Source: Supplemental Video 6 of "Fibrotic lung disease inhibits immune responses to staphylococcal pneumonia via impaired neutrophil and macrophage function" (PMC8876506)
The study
The authors give C57BL/6J mice bleomycin to induce lung fibrosis, or saline as a control, and test how neutrophils and macrophages from these mice behave, including in responses to the bacterium MRSA.

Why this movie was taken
It is the bleomycin half of a pair; Video 5 shows the saline control. Bone marrow neutrophils from bleomycin-treated mice, stained with CellTracker Red (shown here in white), were placed in a well cut in agarose and allowed to move under the agarose toward another well holding WKYMVm (100 nM), a formyl peptide receptor agonist. Single panel, Zeiss LSM 880 confocal, 20x objective, one image every 18 s, stated duration 1.5 h (the file has 260 frames). Migrated cells were tracked with TrackMate in ImageJ; the magenta circles and coloured lines appear to be its spot and track overlays. No clock, scale bar or gradient direction is printed.

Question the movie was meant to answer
How do individual neutrophils from bleomycin-treated mice move under agarose when exposed to this attractant, and how far do they travel?

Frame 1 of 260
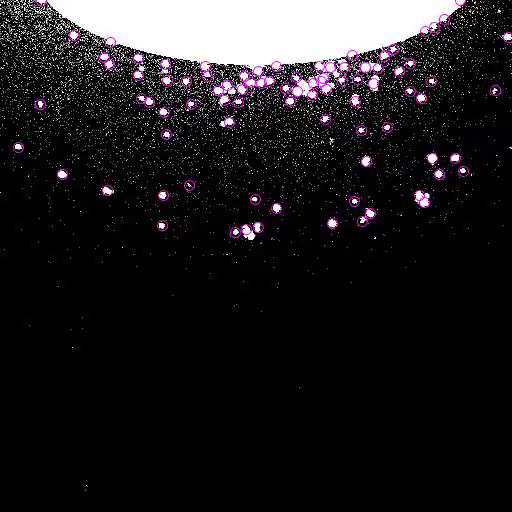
Neutrophils from bleomycin-treated mice are beginning this recording mostly at the rim of their loading well, with a minority already out under the agarose. The saturated arc marks the well, but its smooth, fixed outline recurs in the saline companion and is probably a mask drawn over it, so nothing inside it reports cells. To leave the well, a neutrophil must squeeze between gel and substrate, flattening into a crawl.

In other work, WKYMVm binds the Gi-coupled receptors Fpr1 and Fpr2. Their signalling, through Gβγ, PI3K and Rac, builds branched actin at the front, while RhoA and myosin contract the rear. Small differences in receptor occupancy across the cell bias its direction, and neutrophils can relay the signal by releasing LTB4 (PMC8262914). The experiment asks how well marrow neutrophils do this after lung injury, since bleomycin could alter them before they ever reach the lung.

Tracked cells crowd just outside the rim, and a sparser set, some in small clusters, lies farther out, beyond which the gel is almost empty. Those outer cells probably migrated before imaging began, although spillage during loading could also have put them there. Most look compact and round, but the saturated dye signal would hide thin protrusions, and one frame cannot show which cells are moving. The attractant well is presumably across the empty gel, though its direction is not marked.

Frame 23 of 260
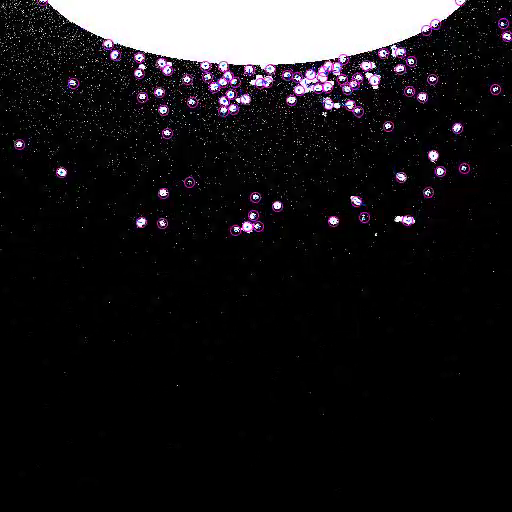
Only a minority of these neutrophils are crawling, and they do not yet share a direction. Over roughly 7 minutes, one cell far out from the well travels several cell diameters away from it, and another beyond the crowded rim does much the same. Others go the opposite way: a cell from the sparse outer zone moves back toward the well, and some just beyond the rim rejoin the crowd there. Most outer cells hold their places, so the front has not advanced into the empty gel.

The travellers lengthen at times, consistent with an actin-driven front and contracting rear, so at least some cells can polarize under the gel. One outer cluster loosens, leaving one cell behind while an elongated pair moves outward.

Mixed headings suggest chemokinesis or a gradient still too shallow to steer by; attraction to neighbours, perhaps through LTB4, could also draw cells back. The still cells may be unresponsive, stuck or damaged, which makes spillage during loading a stronger alternative for the outer group than I first allowed.

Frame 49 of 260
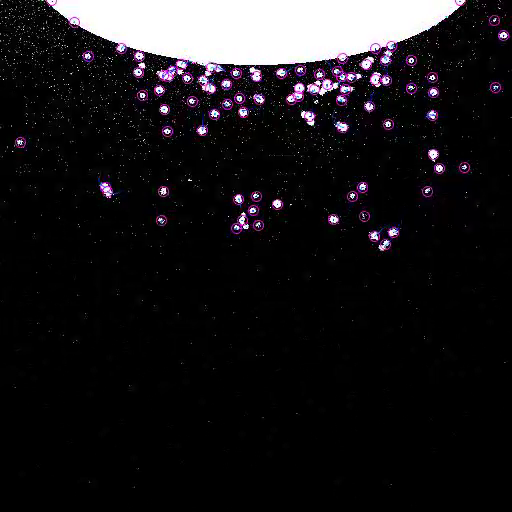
More neutrophils are now leaving the rim crowd, and the farthest front edges outward, but only locally. Over about 8 minutes, several cells from the crowd crawl into the gel that had separated them from the outer group, their tracks trailing back toward the well. Farther out, a lone neutrophil travels about five cell diameters and draws close to the outward-moving pair, now separated, forming a loose trio at the leading edge.

Direction remains mixed. Two outer cells that began far apart, one moving outward and the other partly back toward the well, converge until they touch. Another heads back toward the rim, and one leaves the central cluster wellward while its neighbours stay. These meetings fit neutrophil-to-neutrophil attraction, perhaps via LTB4, though chance encounters in chemokinetic movement could produce them too.

Many compact outer cells remain still beside active crawlers, so confinement alone does not explain their immobility; differences in adhesion, activation or viability are likelier.

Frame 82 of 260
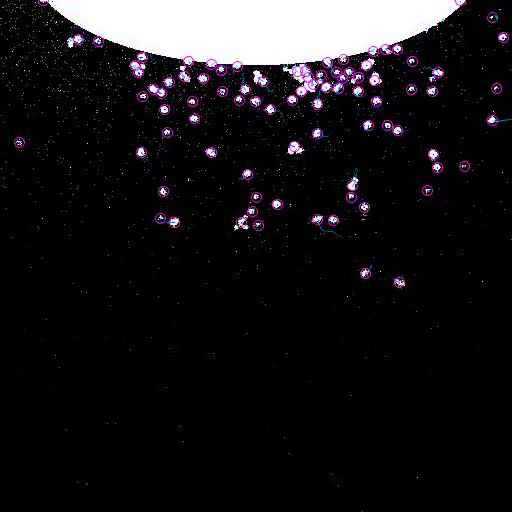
The leading neutrophils are dispersing rather than advancing together. Over about 10 minutes, the trio first tightens, then two members crawl outward and drift apart while the third turns sideways and partly wellward, passing a stationary cell. The outer pair that had met also separates: one cell returns toward the well, the other slips past a motionless neighbour. These contacts are brief, which weakens my case for sustained neighbour attraction, perhaps through LTB4, and suits chance encounters better.

The rim keeps supplying travellers. One crosses roughly five cell diameters to reach the outer group, and a small clump moves outward while staying together. Another leaves the crowd, then curves back, so Rac-driven fronts probably form but are weakly anchored to the attractant direction.

The farthest cells gain only about four diameters, well under the roughly one cell length per minute common for neutrophils elsewhere. Most of the central cluster remains still, consistent with a persistently unresponsive subset.

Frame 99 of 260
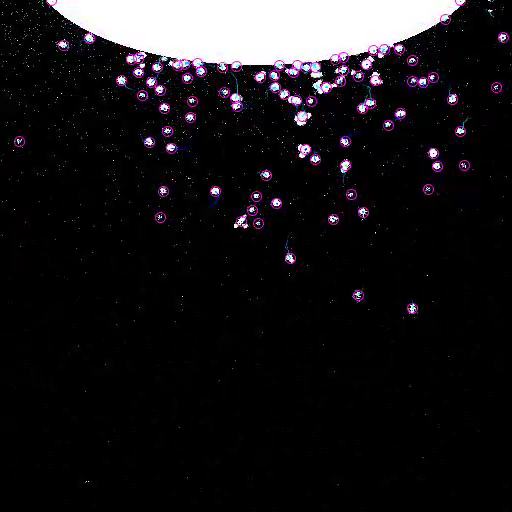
Groups as well as single neutrophils are now leaving the rim, while steering stays inconsistent. Over about 5 minutes, the dense rim clump first tightens, then stretches outward and breaks into a string of cells. Its far end meets a neutrophil that left earlier and has since slowed, forming a compact cluster. Integrin-based contacts or a local LTB4 relay could keep them together, though shared crowding at the exit would do so too.

The trio's third member, last seen turning wellward, crawls outward again for about four cell diameters. It covers nearly one per minute along its curved path, so some of these cells migrate at a typical neutrophil pace. The two leaders gain only two or three diameters, still diverging.

Elsewhere, one neutrophil crawls parallel to the rim, another goes sideways then wellward, and a small clump reverses toward the well. Motility thus looks intact in these cells; directional persistence, perhaps from a weak gradient, seems more limiting. The central outer cluster remains still.

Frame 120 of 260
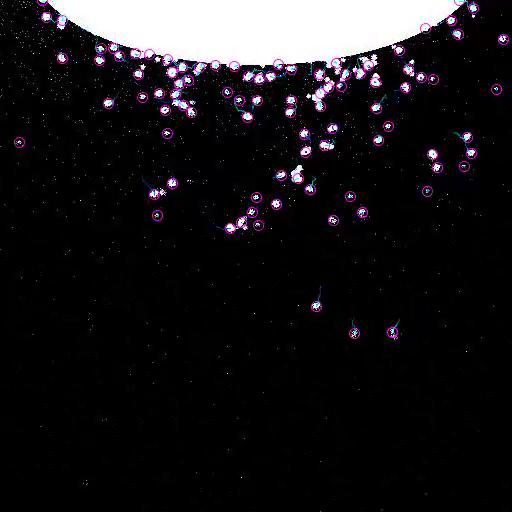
Outward steering is becoming more consistent, at least among the leading neutrophils. Over about 6 minutes all three crawl away from the well: the trailing one covers about five cell diameters, near the usual one per minute, while the two leaders gain roughly three and stop diverging. Their converging paths fit a strengthening gradient, mutual attraction or chance. Behind them, two neutrophils in the outer zone also move outward, and another abandons a wellward course.

The compact cluster crawls outward as a unit, meets a small group, then passes it, leaving two members behind while another moves ahead. Because it stays together far from the exit, I favour cell-to-cell adhesion, probably through β2 integrins, over simple crowding; one motile cell towing passive partners would look similar.

At least one neutrophil nearby still heads wellward. The cell that turned outward reaches the motionless central cluster without visibly rousing it, further supporting an unresponsive or damaged subset.

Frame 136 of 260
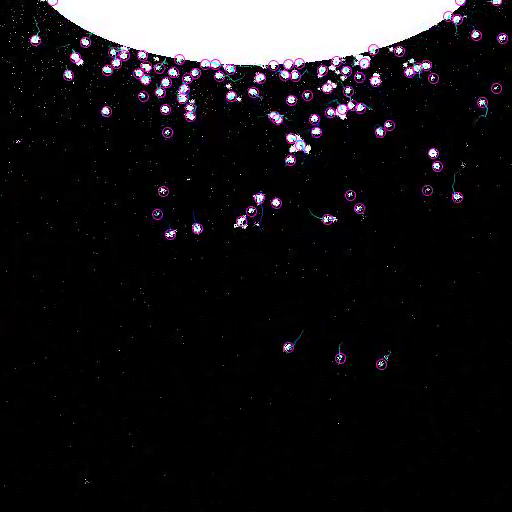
Outward steering is holding among isolated neutrophils, while the compact cluster reverses. Over about 5 minutes, the three leaders keep crawling away from the well on roughly parallel, slightly slanted courses: one covers four to five cell diameters, the others about three. Two cells in the outer zone advance side by side by four or five diameters, leaving a still neighbour behind. Such agreement between separated cells strengthens the case for a shared gradient, presumably WKYMVm.

The cluster stalls, retreats some two or three diameters and merges with cells nearer the well, while a string from the crowd briefly extends to it. Sustained outward guidance of this group now looks unlikely. Local attraction, perhaps LTB4, probably competes with WKYMVm where cells are dense, partly restoring that idea; adhesion after collision could also enlarge it.

Steering still varies. Two adjacent neutrophils part in opposite directions, and another rounds the central cluster before heading wellward among its still-motionless members.

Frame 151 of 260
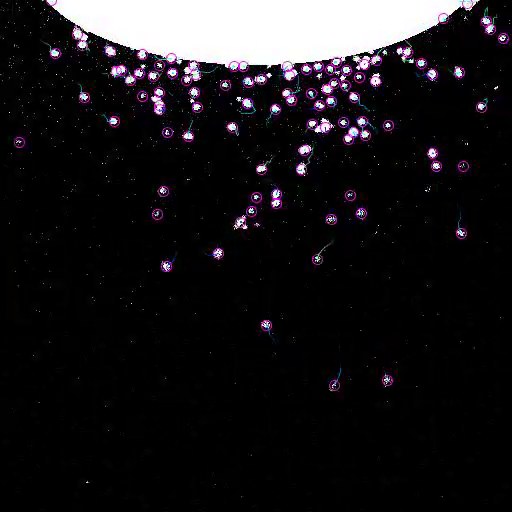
Outward migration is broadening behind the front, but one leader loses its outward course. Over about 4.5 minutes, the neutrophil that had advanced beside the other two veers sideways, then crawls two to three cell diameters back toward the well. The middle leader still gains over two outward, and the third slows. Because leaders at similar distances now disagree, I credited parallel steering too strongly to a shared gradient. The reversing cell may have repolarized, with a new Rac-driven front, or have desensitized its receptors; attraction to cells behind it is also possible.

The compact cluster breaks up: its core keeps retreating while several members peel off outward, so any adhesion or LTB4 attraction there is probably weak or transient.

Farther from the crowd, one neutrophil leaves a motionless neighbour and travels over three diameters outward. The side-by-side pair separates, one member turning sideways. A cell that had headed wellward from the central cluster curves back and settles beside a still cell, showing that these neutrophils can still re-steer.

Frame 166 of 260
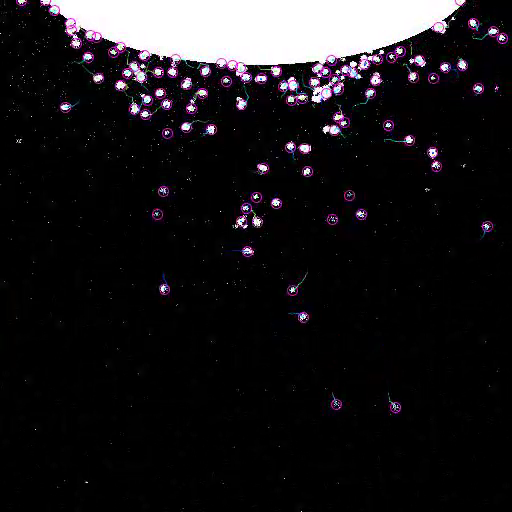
Sideways crawling now competes with outward migration, so motility persists while steering fluctuates. Over about 4.5 minutes, the two farthest neutrophils still gain two to three diameters outward, and two behind them advance about two and four. The leader that reversed crosses sideways, then dips slightly outward; a reorienting actin front explains this better than steady attraction back to the well. A cell near one flank also gives up its outward course, turning sideways, then slightly wellward. Such turns temper my claim that outward migration was broadening.

The compact cluster's core retreats another three diameters and joins the rim crowd. A sustained local pull, perhaps LTB4, or adhesion to moving cells now seems likelier than the transient attraction I proposed. Yet two neutrophils nearby crawl past each other in opposite directions without sticking, so contact alone does not bind them.

In the central cluster, the re-steered cell leaves its still neighbour and threads between motionless members, apparently nudging one about half a diameter. That one is therefore probably not firmly stuck, making inactivity or damage likelier.

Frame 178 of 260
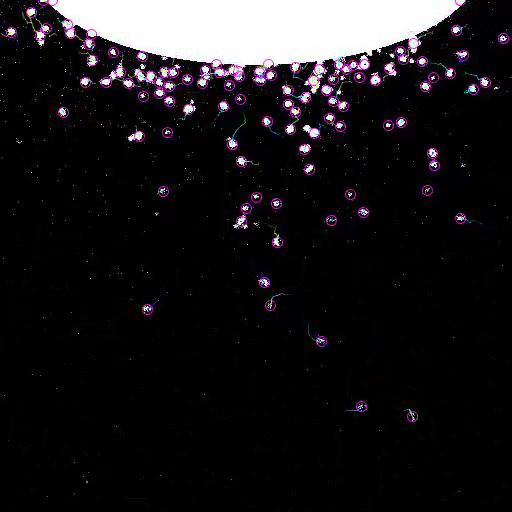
The outward front nearly stalls because its leading neutrophils turn rather than stop. Over about 3.6 minutes, the two farthest cells crawl sideways in the same direction for roughly two diameters; one ends with a short outward turn and the other slightly wellward. Still cells elsewhere keep their places, so this is active crawling, not drift. A locally tilted or flattening gradient could explain it, as could chance repolarization of Rac-driven fronts.

Behind them, outward movement resumes. The leader that had reversed gains about two diameters, while the side-by-side pair member that had turned sideways gains nearly three. The cell threading the central cluster exits sideways, then bends outward, leaving its neighbours motionless.

Near the rim, the dense group loosens and several members spread outward again, so I overstated a sustained local pull. One neutrophil nearby travels over three diameters outward, yet another leaves its still neighbour and heads about three wellward. Motility therefore persists, with directional persistence still the weaker element.

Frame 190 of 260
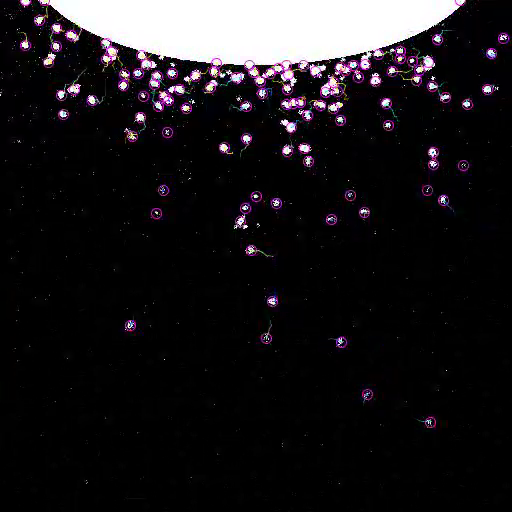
Steering is failing at the leading edge while neutrophils farther back still advance. Over about 3.6 minutes, one of the two farthest cells creeps about a diameter wellward; the other goes sideways with only a slight outward gain. The leader that had reversed now also moves sideways for about two diameters. Behind them, the cell that earlier left a motionless neighbour gains about three diameters outward and one member of the side-by-side pair nearly two, while the other member, now far from its partner, bends toward the opposite flank as it advances. Such disagreement weakens my tilted-gradient idea and favours intermittent repolarization, perhaps on a shallow WKYMVm gradient.

Closer to the well, two neutrophils meet, stay together for a minute or more, then separate, both ending slightly wellward. Contact may reorient their Rac-driven fronts, but lasting adhesion is unlikely. Several cells spread outward from one side of the rim, while others return to the crowd. The cell that left the central cluster turns sideways, its former neighbours still motionless.

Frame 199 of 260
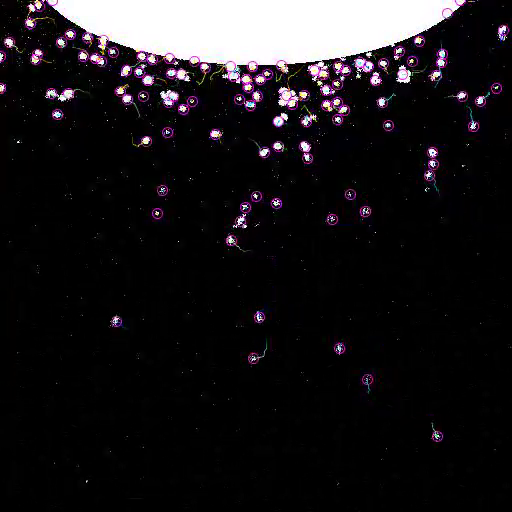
Steering remains unsettled among the leaders, but the farthest neutrophil turns outward again, so "failing" was too strong a word for the front. Over about 2.7 minutes it gains just over a diameter, while the second farthest retreats about as far and the leader that had reversed edges slightly outward. Isolated cells taking opposite courses suit intermittent repolarization of Rac-driven fronts better than a shared change in the gradient.

Two neutrophils behind the leaders keep advancing: the one that earlier left a motionless neighbour crawls outward, then turns sharply sideways, and a member of the old side-by-side pair follows obliquely. Of the two that met and separated, one continues wellward, whereas the other curves outward toward a neighbour, so the encounter fixed no lasting direction.

On one flank, a cell crawls over two diameters wellward and stops beside two still neutrophils. Near the rim, some neutrophils gather into compact clumps while others spread outward. Local attraction, perhaps LTB4, could explain both gatherings, as could chance collision followed by adhesion. The central cluster stays motionless, although the crawler that left it is heading back toward it.

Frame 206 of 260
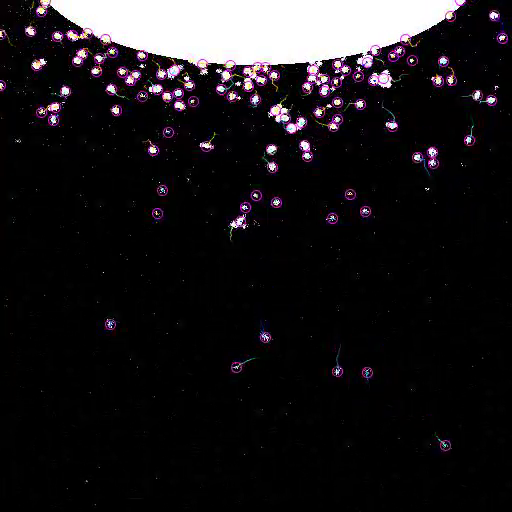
Outward crawling resumes in several scattered neutrophils without becoming a common course. Over about 2 minutes, the leader that had reversed gains two diameters outward, roughly the usual pace, and draws level with the second farthest cell, which still slips slightly wellward. The farthest gains about a diameter on a slant. Of two neighbours behind them, one advances nearly two diameters outward while the other goes mainly sideways. Speed therefore seems less limiting than stable placement of the Rac-driven front.

Near the rim, a dense clump pushes outward and joins neutrophils ahead of it as a short chain, consistent with local attraction, perhaps LTB4, or adhesion after collision. Yet two cells farther out touch for about a minute before one moves on outward.

On the flank, the neutrophil I described as stopping beside two still cells had only paused: it slips past one and goes sideways. The crawler that had left the central cluster completes its return and presses against the bright member, which remains motionless. Attraction to these cells or a wandering path could both bring it back.

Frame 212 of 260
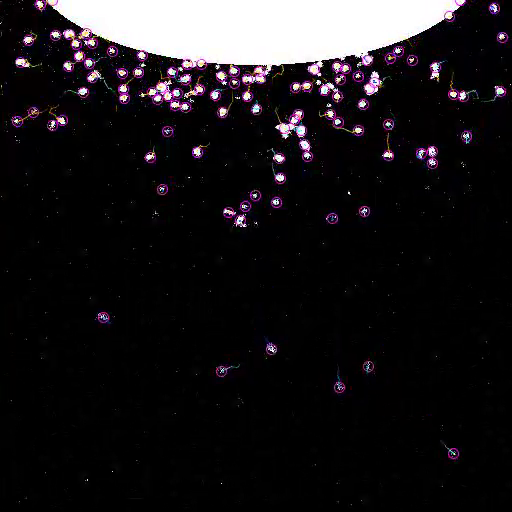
Outward crawling persists, but each neutrophil still seems to steer for itself. Over about 1.8 minutes, the leader that had reversed gains another one and a half diameters and passes the second farthest cell, which slips slightly wellward only a few diameters away. Neighbours this close should sense nearly the same WKYMVm, so differences in polarity or receptor sensitivity probably explain their disagreement. The farthest keeps its slant for another diameter, and the two neighbours behind the leaders still diverge.

Nearer the well, the dense clump tightens, moves outward and extends to a stationary pair, which does not visibly respond. Local attraction, perhaps LTB4, or adhesion could hold the clump together. Elsewhere, two overlapping neutrophils separate as one crawls nearly three diameters outward, so contact need not trap a cell.

The crawler that had returned to the central cluster pulls away wellward and sideways after a minute or so. Its neighbours remain still, again consistent with an inactive or damaged subset.

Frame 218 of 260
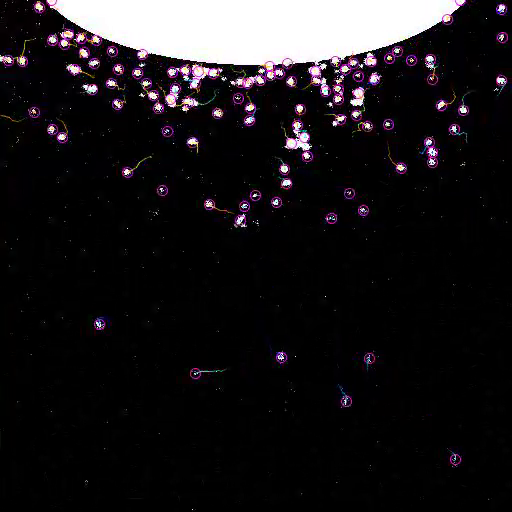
Outward crawling continues, but the farthest neutrophil slows and the others still choose separate courses. Over about 1.8 minutes, the leader that had reversed gains just over a diameter outward, while its close neighbour slips slightly wellward and the farthest cell advances only about half a diameter. One of the two neighbours behind the leaders runs more than two diameters almost straight sideways, and the other gains about one, obliquely. A persistent run in the wrong direction suggests its Rac-driven front is stable but poorly aligned to WKYMVm, so misplacement, as well as instability, of the front may limit guidance.

Nearer the well, the dense clump creeps another diameter outward and engulfs the nearer cell of the stationary pair, while the farther one stays put. Adhesion or local attraction, perhaps LTB4, could keep it together. Ahead of it, two outward-moving neutrophils draw closer as the front one slows. The crawler leaving the central cluster continues nearly two diameters sideways and slightly wellward, its former neighbours still motionless.

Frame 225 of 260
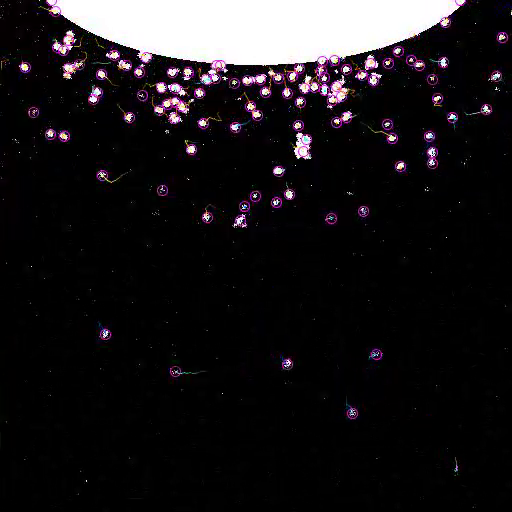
Outward crawling continues at the front, again without a shared heading. Over about 2 minutes, the leader that had reversed gains another diameter outward and the farthest neutrophil slightly less, while the leader's neighbour moves sideways and slightly wellward. The sideways runner covers nearly two more diameters on an almost straight course, supporting a stable but misaligned Rac-driven front.

Elsewhere, fronts do re-aim. The crawler that left the central cluster turns outward for about a diameter, whereas a flank cell travels over two diameters obliquely outward, then hooks back wellward. Another outward runner on the opposite flank nearly stops.

The dense clump advances and merges with the farther stationary cell too, which had not moved to meet it. This favours collision and adhesion there over mutual attraction; my earlier "engulfs" meant joining the clump, not phagocytosis. Just ahead, the two neutrophils that had drawn closer separate as the front one advances and the rear veers sideways.

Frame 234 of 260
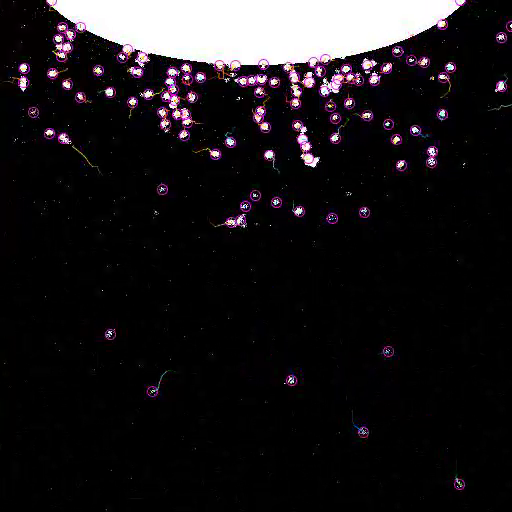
Outward progress strengthens at the front as a misdirected neutrophil corrects its course. Over about 2.7 minutes, the sideways runner bends outward while still crawling, so its Rac-driven front was stable but not permanently misaligned. A strengthening WKYMVm signal or spontaneous turning could explain this. The leader that had reversed gains nearly two diameters and the farthest cell about one and a half, but the leader's neighbour still goes sideways.

Elsewhere, at least one cell crawls fast in the wrong direction: the flank neutrophil that hooked wellward runs about five diameters toward the well, nearly two per minute, and reaches a still pair. The crawler that had left the central cluster swings back for a second time and touches its bright, still member. Repeated return makes attraction to these cells a little likelier, but chance could produce either meeting.

The dense clump stretches into a string as its outer end advances about a diameter, consistent with adhesive contacts under tension, or with members crawling in file. Ahead of it, the two separated neutrophils head opposite ways, outward and wellward.

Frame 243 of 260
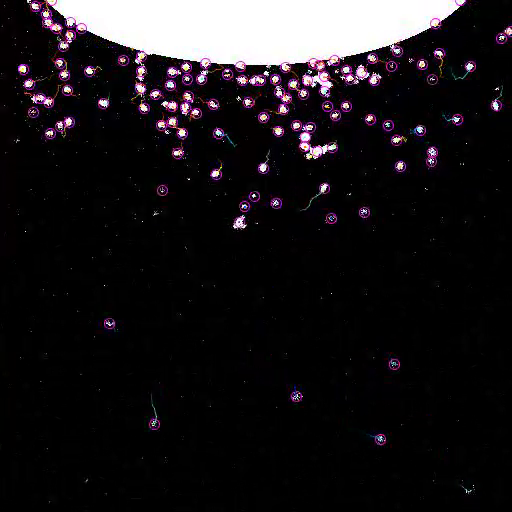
Outward guidance holds in some leading neutrophils but lapses in others. Over about 2.7 minutes, the runner that bent outward gains nearly three diameters on a nearly straight course, so its Rac-driven front appears both re-aimed and stable. Two other isolated cells gain a little over one diameter outward. The farthest cell creeps less than a diameter on a slant, the next farthest turns mainly sideways, and another retreats about a diameter.

The two neutrophils that had separated ahead of the dense clump now swap headings: the outward one runs about three diameters sideways and wellward, while the other turns outward. Opposite reversals in one region suit individual repolarization better than a regional WKYMVm change.

The clump's string shortens and bends sideways onto a neighbour, so its outward push was temporary; adhesion or local attraction, perhaps LTB4, could explain the bridge. At the central cluster, the returning crawler stays pressed against the bright member, making adhesion likelier there. More cells spread in file from the rim.

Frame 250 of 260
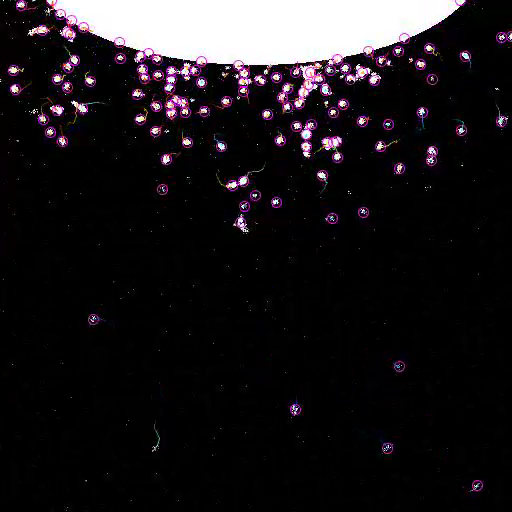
Neutrophils continue to advance while steering individually, and two now turn toward each other. Over about 2 minutes, these isolated cells, between the dense clump and the motionless central cluster, both crawl outward, then curve inward along mirrored paths until they touch. Reciprocal turning makes mutual attraction, perhaps via LTB4, likelier than in most earlier meetings, though chance remains possible and nearby still cells do not respond.

The clump's bridge parts, leaving a small group apart from the remaining column. Whatever adhesion or attraction made it was brief, and members probably crawled apart. Nearer the well, another oblique string of cells forms from the crowd.

At the front, the runner that had corrected its course gains about two diameters outward, near the usual pace, and two other leaders about one each. The farthest cell shifts sideways, as does another distant cell by over a diameter. Fronts thus stay motile but imperfectly aligned to WKYMVm, as elsewhere, where flank neighbours crawl in opposite directions.

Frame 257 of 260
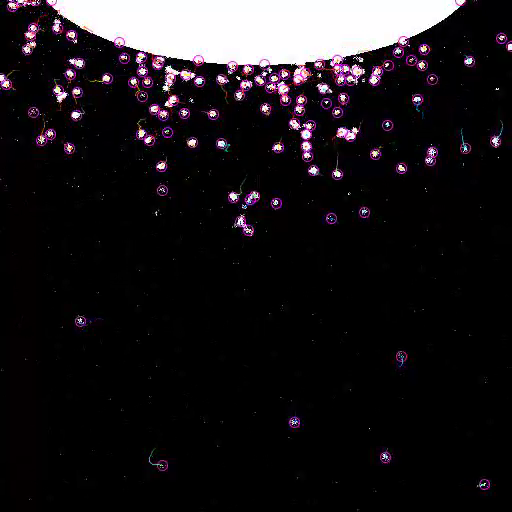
The neutrophil meeting beside the central cluster proves brief, and one leading cell loses its outward course. Over about 2 minutes, the two cells that had curved together first overlap and creep outward, then part within a minute or so. One stays put, while the other slides onto a still cluster member, which does not visibly respond. So quick a separation weakens my case for mutual attraction: LTB4 could have drawn them together, but contact did not hold them. On the far side of the bright cluster member, a second cell also comes clear, probably the returning crawler working round it, so that long contact did not hold firmly either.

The corrected runner gains about one and a half diameters outward, then hooks sharply sideways, so I called its Rac-driven front stable too soon. Two other leaders still gain roughly a diameter outward, but the farthest cell and another far cell go sideways and one retreats.

On one flank, two neutrophils run about two diameters outward as a neighbour heads wellward. The group freed from the column shifts sideways and slightly wellward as its shed outward crawler moves on, and the column's outer end stays put. Motility thus outlasts directional persistence, probably through individual repolarization on weak WKYMVm guidance.

